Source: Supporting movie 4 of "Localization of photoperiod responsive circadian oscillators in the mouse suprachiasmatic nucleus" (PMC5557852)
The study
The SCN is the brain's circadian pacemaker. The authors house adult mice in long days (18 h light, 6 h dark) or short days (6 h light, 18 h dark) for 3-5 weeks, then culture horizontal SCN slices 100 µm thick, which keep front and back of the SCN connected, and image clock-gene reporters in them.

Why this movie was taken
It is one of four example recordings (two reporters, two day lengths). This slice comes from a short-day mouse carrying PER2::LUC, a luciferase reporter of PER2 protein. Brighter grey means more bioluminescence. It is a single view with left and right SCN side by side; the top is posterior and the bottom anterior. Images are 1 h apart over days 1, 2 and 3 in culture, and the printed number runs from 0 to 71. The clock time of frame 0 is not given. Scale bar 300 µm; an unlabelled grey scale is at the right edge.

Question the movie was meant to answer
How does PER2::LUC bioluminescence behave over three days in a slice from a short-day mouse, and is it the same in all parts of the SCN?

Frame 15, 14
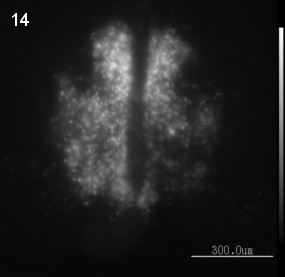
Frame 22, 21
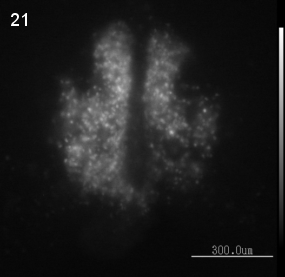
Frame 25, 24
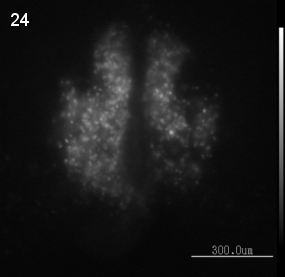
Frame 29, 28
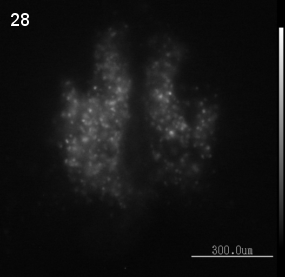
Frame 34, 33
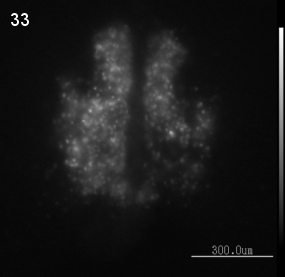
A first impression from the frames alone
The right central patch slips later each day, as if neighbouring parts of one SCN ran at different periods. The notes time the posterior crests at about 15.5, 38-39 and 61-62 h (about 23 h apart). The right patch crests at about 17, 40-42 and 65 h (nearer 24 h), so its lag behind the columns grows from about 1 to 3 h. At hours 70-71 the patch is still bright while the right posterior end is almost empty. A coupled network should hold a fixed lag. A growing lag suggests a weakly bound subregion, or a network relaxing from a tightly aligned short-day state towards its own free-running order. Three cycles at 1 h sampling in one slice make the trend suggestive only.

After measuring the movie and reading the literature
One clock patch slips later each day
In one slice of the mouse brain's daily clock, a patch on the right side peaks about 2, then 3, then 4 hours after the rear tip on successive days, while the matching patch on the left keeps a nearly steady delay; the cause is untested.

The suprachiasmatic nucleus keeps daily time because its cells hold one another to a common period. Parts that peak early and late should then keep a fixed order. In this short-day slice one part does not. This is one slice with three peaks, and the decisive tests (longer recording, cutting the patch free) cannot be run on it.

The posterior ends crest at about 15.6, 38.8 and 62 h, a 23 h rhythm. The right central patch crests at 17.6, 42.0 and 65.7 h. With a broader fit its lag is 2.3, 3.3 and 4.3 h, each step of growth excluding zero by bootstrap; matching whole waveforms gives 1.7, 3.1 and 3.1 h, so only the first step is firm. Of eight cell-sized spots in the patch, eight slip from day 1 to 2, and all seven that can be followed slip by more than 1 h by day 3; in the left mirror patch one of eight does, or three of eight after detrending. A simulated fixed lag with the patch's own rising baseline shows no growth, while a simulated growing lag is recovered. The observation is confirmed.

The interpretation is only partly supported. Eight of eight patch spots fit periods above 24 h and none of eight posterior spots does, but nine of eleven right anterior spots also do, without a growing lag, so these short fits cannot prove separate periods. The patch loses amplitude and its pixels spread in phase, yet the left mirror loses nearly as much amplitude without slipping. I favour a weakly held patch loosening in culture, at about even odds. Weak coupling, intrinsic period and the choice of side are inferred. The dim right anterior may hint at damage, but group maps are low there too.

None of three other movies shows the same right-sided slip. The short-day Per1-luc slice shows a partial one on the left, the long-day PER2::LUC slice does not, and the long-day Per1-luc slice fades.

The source paper measures day 1 and reports a static lag of the centre in short days. Its Fig. 1d plots the event without comment: at 21:00 on day 3 only the central patch is bright.

The elements are known. Rat horizontal slices have caudal short-period and rostro-lateral long-period regions, exposed by forskolin or cutting. Thin slices tend to synchronise weakly and damp early. Mouse averages show phases largely stable for three cycles, some central change and no regional period difference. What is left as new is one spontaneous, one-sided case in an uncut short-day mouse slice.

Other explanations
1. Relaxation from a short-day aligned state to a new fixed lag: about 22%. For: waveform lags 1.7, 3.1, 3.1 h look saturating; partial left-sided growth in the short-day Per1-luc slice. Against: left mirror stays near 2 h, right lateral arm catches up, peak lag still grows on day 3.
2. Non-stationary start: slicing aligned all regions (common trough at hour 5.5-6.8), which then spread to natural order: about 15%. For: many regions gain some lag day 1-2 (right anterior +0.8 h, left anterior 7 of 8 spots). Against: most of these fall back day 2-3, the patch does not. Cannot be fully separated from rival 1.
3. Baseline or damping artefact with a fixed lag: about 8%. The patch daily mean does rise (61, 83, 88). A synthetic fixed 2 h lag with the patch's own troughs and peaks gives 2.3, 2.2, 1.8 h, no growth; a synthetic growing lag is recovered as 2.4, 3.2, 3.9 h.
4. A few late bright cells, drift or focus: about 5%. Dim and bright halves, median pixel, four of four quadrants, unregistered data and 7 of 7 spots agree.

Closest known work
Nearest: PMC9578605 (opened by passages): rat Per2::dLuc horizontal slices; caudal-medial region below 24 h, rostro-lateral above 24 h; caudal fragment 23.5 h, rostral 24.6 h after cutting. Same: direction and size of the split. Differs: rat, forskolin or cutting needed, vehicle slices had similar periods. Left as new: a gradual, one-sided slip of one patch in an uncut, undrugged short-day mouse slice.
PMC3017566 (opened by passages): adult PER2::LUC mouse, 12:12; regional phases largely kept over three cycles, with changes in the central SCN (their Fig. S2, not viewed); no regional period difference (p = 0.7), which speaks against a general regional period split.
PMC5179103 (opened by passages): wider peak times and higher period variability in long-day anterior SCN; no growing regional lag in the passages read.
PMC3162606 (opened by passages): rat; slices of 100 um or less tend to weak synchrony and early damping.
PMC6867713: abstract only; short-day SCN unified in phase.

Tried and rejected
Drift, background, few bright cells, and baseline or damping artefact (synthetic negative and positive cases) rejected as main cause. A general short-day property is not supported: most tiles and the left mirror hold, and the other short-day movie shows it only partly, on the other side. A claim that only the patch has a long fitted period was dropped: right anterior 9 of 11 and right lateral 4 of 7 spots also fit above 24 h without a growing lag. Blank period maps in a check replaced by block maps and regional lags. Long-day Per1-luc fits (median 26.7 h) unreliable because the slice fades.

